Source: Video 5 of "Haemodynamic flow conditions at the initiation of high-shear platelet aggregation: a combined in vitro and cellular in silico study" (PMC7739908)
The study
The authors perfuse heparinized porcine whole blood or platelet-rich plasma (PRP, red cells removed by sedimentation) through stenosed microfluidic channels coated with type I collagen, and compare platelet aggregation with simulations of the flow, to examine the role of high shear.

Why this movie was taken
It is the example PRP experiment in Casa's flow chamber (label: "Casa chip - Platelet-rich plasma"). Single panel, bright-field, 5x magnification, viewed from the top; no fluorescent label. In PRP, platelet aggregates show as darker areas; their height cannot be seen. The dark horizontal lines are the channel's side walls (channel width 480 µm). Vertical dashed lines mark the edges of the contraction (first to second line) and expansion (third to fourth); the stenotic section lies between the second and third. Flow is left to right in the paper's plots, presumably here too. Constant pressure head; stated flow rate 4.9 × 10⁻⁹ m³/s. Images taken twice a second, played 10 times faster than real; no clock or scale bar.

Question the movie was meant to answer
Do platelet aggregates form in the channel without red blood cells, and if so, where, and how does their distribution change over time?

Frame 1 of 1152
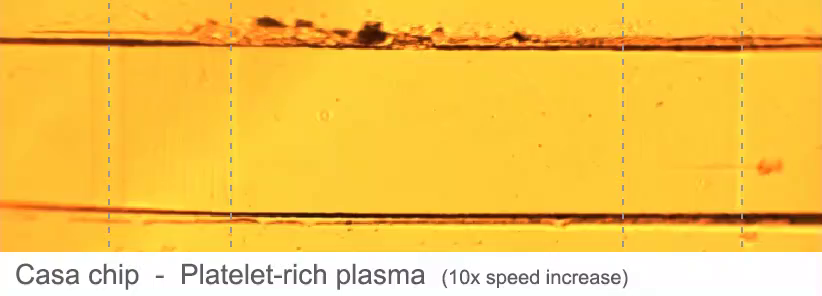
Platelets suspended in pig plasma are about to be driven over collagen through a channel that narrows in height, to test whether they can build a thrombus without red cells. In whole blood, red cells crowd the core of the flow and push platelets toward the wall, so removing them should slow platelet delivery to the collagen; in this chip, aggregation in plasma took about three times longer to get under way than in whole blood (PMC7596481). From other work, von Willebrand factor from the plasma binds collagen and stretches under high shear, exposing sites that platelet GPIb catches with fast, reversible bonds. Collagen signalling through GPVI then activates the platelets, which release ADP and thromboxane and cross-link through integrin αIIbβ3. Heparin restrains thrombin, so any growth here should come mainly from platelets and von Willebrand factor rather than fibrin. The contraction raises shear, the stenosis sustains it and the expansion relieves it, so where aggregates appear will hint at which flow conditions favour capture.

At this moment the collagen surface carries no recognisable aggregate: the stenosis is uniformly clear, with only isolated specks. The lumen is about as clear as the chip outside it, so the platelet-rich plasma has probably not yet arrived. The dark clumps beyond the side wall lie outside the lumen, and the patch just past the expansion is probably pre-existing material, a baseline to discount later.

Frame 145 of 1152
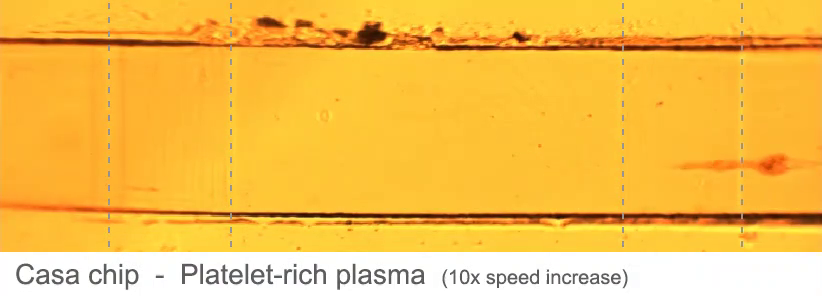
Platelet-rich plasma enters the channel early in this interval, and its platelets then probably accumulate at a few favoured sites rather than coating the collagen evenly. Its arrival shows as a slight, lasting darkening of the lumen, stronger in the deeper channel upstream than in the shallow stenosis, while the chip outside stays unchanged. The patch at the end of the expansion was there before the plasma arrived, but it now roughly doubles or more in area and darkens. Its faint streak thickens and lengthens by about 120 µm back toward the stenosis, with a thin extension on the other side. Whatever seeded this patch, it is now an actively growing deposit.

A second, much smaller streak appears late, inside the contraction near a side wall, and lengthens along the flow axis. That alignment suggests platelets joining bound neighbours along the streamlines, probably through von Willebrand factor and αIIbβ3, although trapped material drawn out by flow could look similar. If flow runs as presumed, the larger deposit is gaining on its upstream side, where arriving platelets would meet it first.

The stenosis itself remains clear, so sustained high shear has not yet produced visible aggregates there. Resolved growth without red cells is slow and patchy so far.

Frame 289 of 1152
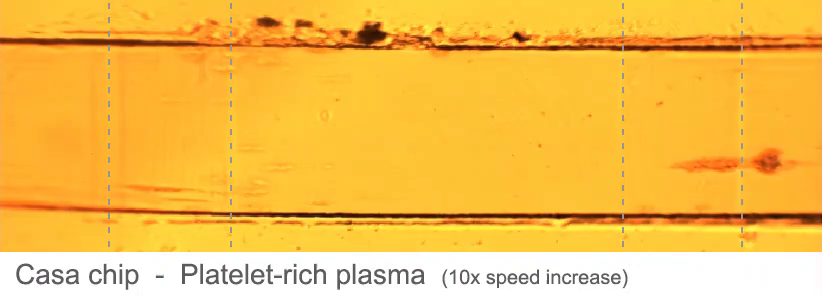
Platelets are now capturing on the collagen at many separate points where shear rises, so aggregation no longer depends on one or two sites. Faint streaks aligned with the flow multiply in the late contraction and, for the first time, in the entrance of the stenosis, mostly toward the side walls. The first contraction streak lengthens and is joined by neighbours. Accelerating flow probably helps stretch von Willebrand factor here for GPIb to catch, and recruited platelets then extend each deposit along the streamlines. Upstream capture could also thin the near-wall platelet supply, which might help explain why most of the stenosis stays clear.

The deposit beyond the expansion becomes darker and mottled, consistent with thickening or packing, while its streak within the expansion widens. The streak's upstream tip barely advances, so my idea of continuing upstream growth is weakened. Its thin downstream tail fades, perhaps as loosely held material rearranges or detaches.

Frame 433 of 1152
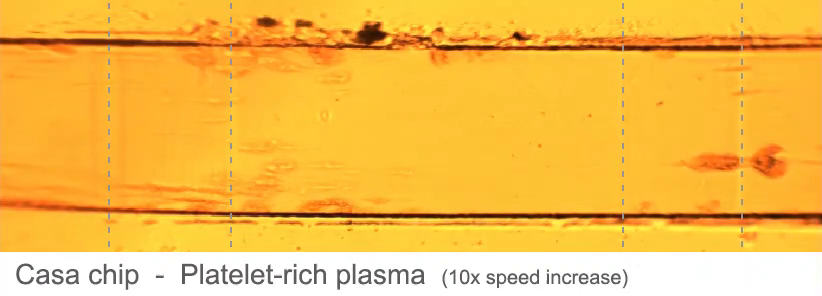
Platelet capture is now spreading along the side walls, so the stenosis is no longer nearly clear. Rounded deposits appear first at one wall, in the late contraction and about halfway along the stenosis, then at both walls near the stenosis entrance, where they keep enlarging. Their breadth contrasts with the thin streaks further in. Slower flow in the corners probably lets recruited platelets pile outward, held by αIIbβ3 and ADP signalling, although material caught on rough wall edges could seed them too. Entrance streaks also multiply and merge into patches, while the middle of the stenosis remains largely bare.

The old deposit beyond the expansion sprouts two lobes that spread sideways and downstream, as if platelets were collecting where flow divides around it. Its streak broadens but does not advance upstream, so my early upstream-growth reading no longer holds. New fine streaks near the expansion's end show that capture also starts afresh where shear falls.

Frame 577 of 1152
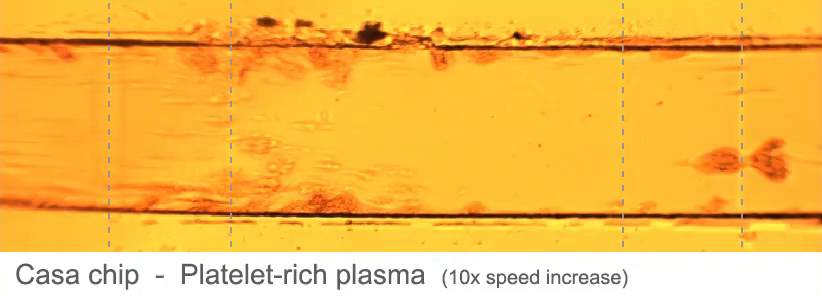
Platelet aggregates are now growing mainly on one another, consolidating the stenosis entrance rather than advancing evenly through the stenosis. Wall deposits there enlarge steadily and reach inward, while streaks between them multiply and merge into mottled patches. As the deposits leave the corners, slow corner flow alone no longer explains them. Bound platelets probably release ADP and present von Willebrand factor and fibrinogen, recruiting more through GPIb and αIIbβ3, and the flow they deflect may steepen local shear.

Capture also extends through the contraction and slightly upstream, where faint streaks and a wall deposit strengthen. The central downstream half of the stenosis stays bare, so sustained high shear alone seems insufficient; upstream platelet depletion is another possibility.

At the expansion, the old deposit's streak broadens and its lobes spread sideways, with no clear detachment. The fine streaks nearby barely grow, weakening my suggestion that falling shear favours fresh capture.

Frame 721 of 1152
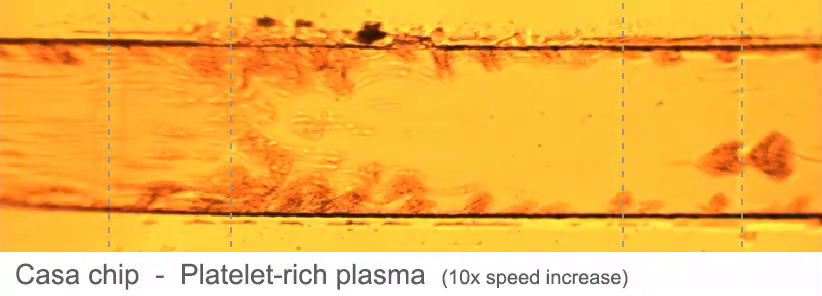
Platelet aggregates at the stenosis entrance are joining into larger masses that probably begin to redirect the flow. Separate islands there fuse into an oblique ridge that meets the enlarging wall deposits, and the clear pocket behind it shrinks. Nearby streaks, once parallel to the channel, now curve toward the open centre, as expected if plasma is squeezed through the remaining gap. Platelet-to-platelet bridging through αIIbβ3 and von Willebrand factor could close such gaps, although aggregate height, and so true blockage, is unknown.

Capture also spreads along both side walls through the downstream stenosis and expansion, where new spaced mounds appear and grow gradually. Platelets or small aggregates therefore still reach these walls, which weakens my upstream-depletion idea, at least near the walls. The central downstream stenosis stays bare, consistent with corners favouring retention.

Beyond the expansion, the old deposit's lobes fill in and merge into a compact wedge, so it keeps growing without visible detachment.

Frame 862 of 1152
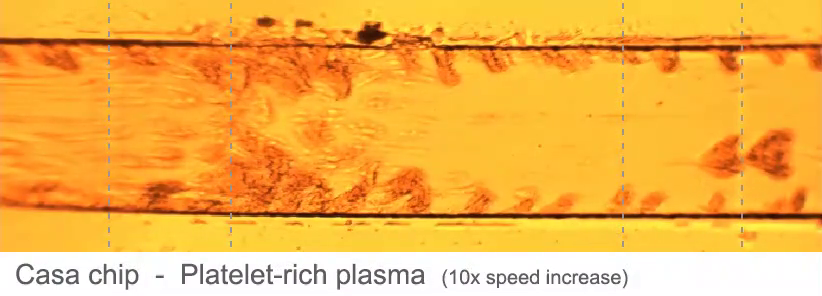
Platelet aggregates at the stenosis entrance are now filling in and thickening more than advancing downstream. The clear pocket behind the oblique ridge closes gradually, leaving one mottled mass against the wall. Its darkening fits added platelets or tighter packing, perhaps through actomyosin contraction, though aggregate height is unknown. Between the opposing masses, small islands enlarge but a passage remains. Under a constant pressure head, narrowing should raise resistance and reduce total flow, while shear may still rise locally in the gap.

Platelet supply clearly persists farther along: separate mounds on both walls through the downstream stenosis and expansion darken and reach farther into the lumen. Many lean with their free tips downstream, supporting the presumed flow direction and suggesting that drag bends them or guides platelet addition. Contraction streaks also darken. In the centre of the downstream stenosis, bare until now, the first few faint streaks appear along the flow, so platelets can be caught there too, only later and more sparsely than at the walls.

The old deposit's upstream part widens slightly, but its wedge barely enlarges, so its growth is slowing, perhaps because fewer platelets pass the entrance masses or local capture is saturating.

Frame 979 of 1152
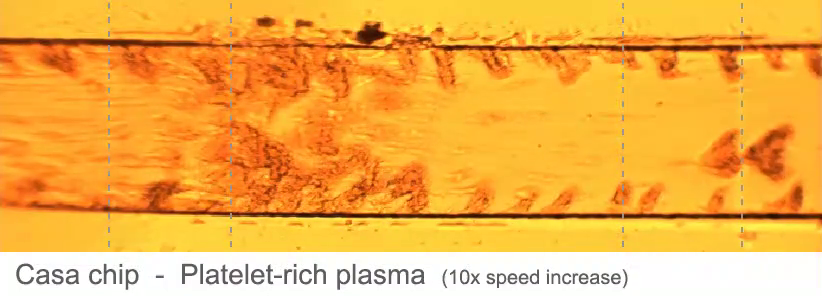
Platelet aggregates at the stenosis entrance are now bridging toward one another, narrowing the remaining passage. The mid-channel island widens and darkens until it joins the mass on one side, while a faint body opposite fills in toward the other wall's deposits. A curved, oblique lane remains between them. Flow focused through it may limit αIIbβ3 bonding by shearing off weakly held platelets. Dark smears that last a single image now cross the open lumen more often and bend around the old deposit. They are probably platelet clumps carried past, but some pass upstream of the entrance too, so they need not come from its masses.

Capture also strengthens upstream: a new wall mound appears early in the contraction and darkens, and nearby streaks thicken. A diffuse patch develops just downstream of the entrance masses, and faint streaks multiply in the centre of the downstream stenosis.

Farther downstream, the wall mounds change posture more than size: many that lay along the flow now stand across it, narrower and crisper. The old deposit gains little area. In similar experiments such mounds grew along the flow, then rose and contracted as it slowed (PMC7596481). Falling drag and actomyosin contraction therefore probably act here, and reduced flow would also fit the slow downstream growth.

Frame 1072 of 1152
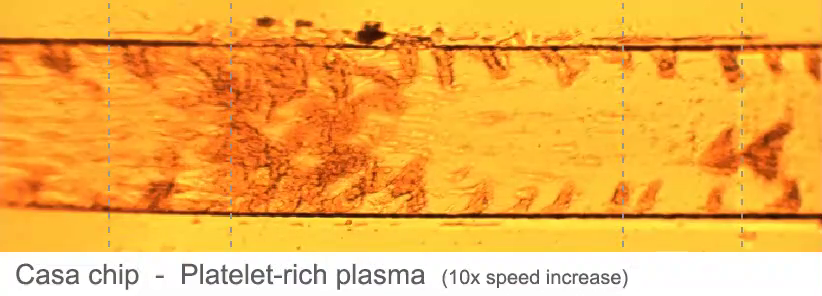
Platelet aggregates at the stenosis entrance are closing most of the remaining passage, and the flow past them is collapsing. The mid-channel mass fills in and joins the ridge beside it, pinching the lane's inner end into a small clear pocket. Only a shorter, narrower oblique gap stays open toward the opposite wall deposits. Recruited platelets probably bridge through von Willebrand factor and αIIbβ3, while sheltered pockets may retain ADP and thromboxane. The upstream and downstream parts of the mass also draw together by a few micrometres, which fits actomyosin contraction. Complete occlusion cannot be judged without aggregate height.

Early on, dark clumps still race through the downstream stenosis as long smears. Then, within about 10 s near the end, the lumen fills with many short specks. Slower flow best explains this: platelet clumps that were blurred by speed become resolvable, as near-occlusion under a constant pressure head would predict.

The old deposit becomes gradually more angular. Its upstream lobe keeps its area and turns triangular, while its wedge shifts several micrometres upstream, so it is probably contracting or relaxing as drag falls rather than losing material.

The downstream wall mounds barely grow. Faint streaks continue to multiply in the centre of the downstream stenosis, but no large aggregate forms there.

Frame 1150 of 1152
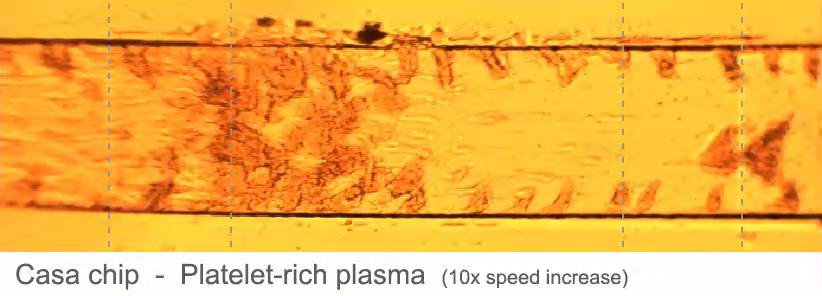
Platelet aggregates at the stenosis entrance have now all but stopped the flow, and they compact rather than spread. Specks in the open lumen can be followed from image to image: all drift downstream, confirming the flow direction, and they slow from about 60 to 9 µm/s. That is more than a thousand times slower than the starting flow rate implies, so the entrance is nearly occluded, although plasma still creeps through. The specks thin to about half their peak number, and the lumen downstream clears slightly, perhaps because the entrance masses now hold platelets back or because clumps settle.

The masses' upstream faces keep darkening at the contraction-stenosis boundary, as expected if arriving platelets are caught there or packed more tightly. Their downstream parts draw back upstream by only 1–2 µm. In similar experiments, occluding clots shrank this way, most on the downstream side, through actomyosin contraction or lost drag (PMC7596481). The oblique lane looks slightly clearer, partly because the plasma itself has cleared, so the remaining leak may run through it or beneath the visible masses.

The old deposit keeps its angular form, and its wedge edges slightly toward its upstream part. Downstream wall mounds barely change, and the central downstream stenosis keeps only thin, faint streaks. Platelets have therefore nearly blocked the channel without red cells, mainly at the stenosis entrance, with smaller deposits along the walls and at the expansion.

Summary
Platelets in plasma are captured on collagen and then build on one another. From other work, von Willebrand factor and GPIb capture them, collagen and released ADP activate them, and αIIbβ3 links them; none of these molecules is seen here. Times take 0.4 s per movie frame: the moving specks show that the file carries four images per five frames, and images were taken twice a second.

At the start, only the patch beyond the expansion is visible. Plasma arrives within about 15 s, and the patch is growing by 1 min (frame 145). By 1.9 min (289), streaks along the flow lie in the contraction and stenosis entrance. By 2.9–3.8 min (433–577), deposits spread from the side walls and merge. By 4.8 min (721), a ridge occupies the entrance, and mounds line the walls downstream. From 5.7 to 7.1 min (862–1072), the entrance masses fill in and nearly bridge the channel, and the wall mounds turn upright. Around 7 min (1045–1070) slow specks appear, and by the end (1150, 7.7 min) they drift downstream at only about 9 µm/s, so the channel is nearly occluded and the masses are compacting.

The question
Platelets do form large aggregates after red-cell removal, enough almost to stop the flow. They are sparse through frame 289, first as streaks in the contraction and then at the stenosis entrance. By frames 577–721 the entrance dominates, with separate deposits along both walls into the expansion. By frames 979–1150 the entrance mass spans most of the width and capture extends upstream, while the central downstream stenosis, bare until about frame 790, gains only thin streaks.

The movie answers clearly whether, where and when aggregates form in top view. It answers only partly for true thrombus distribution: height, complete occlusion and residual red cells cannot be judged, and the expansion patch was present before the plasma arrived. One plasma example cannot show how red cells alter aggregation; in a larger series with this chip, occlusion took 2.2–2.5 times longer in plasma than in whole blood (PMC7596481).

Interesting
1. Wall aggregates grow as separate mounds, roughly 150–170 µm apart, that first lie along the flow and later stand across it (frames 721–1061). Similar mounds have been reported in plasma, with regular spacing and unknown cause (PMC7596481). Falling drag or contraction could raise them; regularly spaced von Willebrand factor strings, local collagen or wall roughness could set their positions. The pattern is clear, the cause uncertain. Compare smooth and patterned walls while labelling von Willebrand factor.

2. The centre of the downstream stenosis collects only late, thin streaks while its walls collect large mounds. Central shear may favour detachment, or corners may favour retention; an unseen thin layer is possible. I am fairly confident of the pattern, less of the cause. Label platelets and von Willebrand factor, image in depth, and vary stenosis length.

3. Established aggregates compact as the flow fails: upstream and downstream parts of the entrance mass converge and the expansion deposit becomes angular (frames 979–1150), without clear loss of material. Actomyosin contraction and elastic recoil from lost drag could both act, and the shifts are only a few micrometres. Measure flow during fluorescence imaging and compare untreated platelets with blebbistatin-treated ones, which cannot contract through myosin.

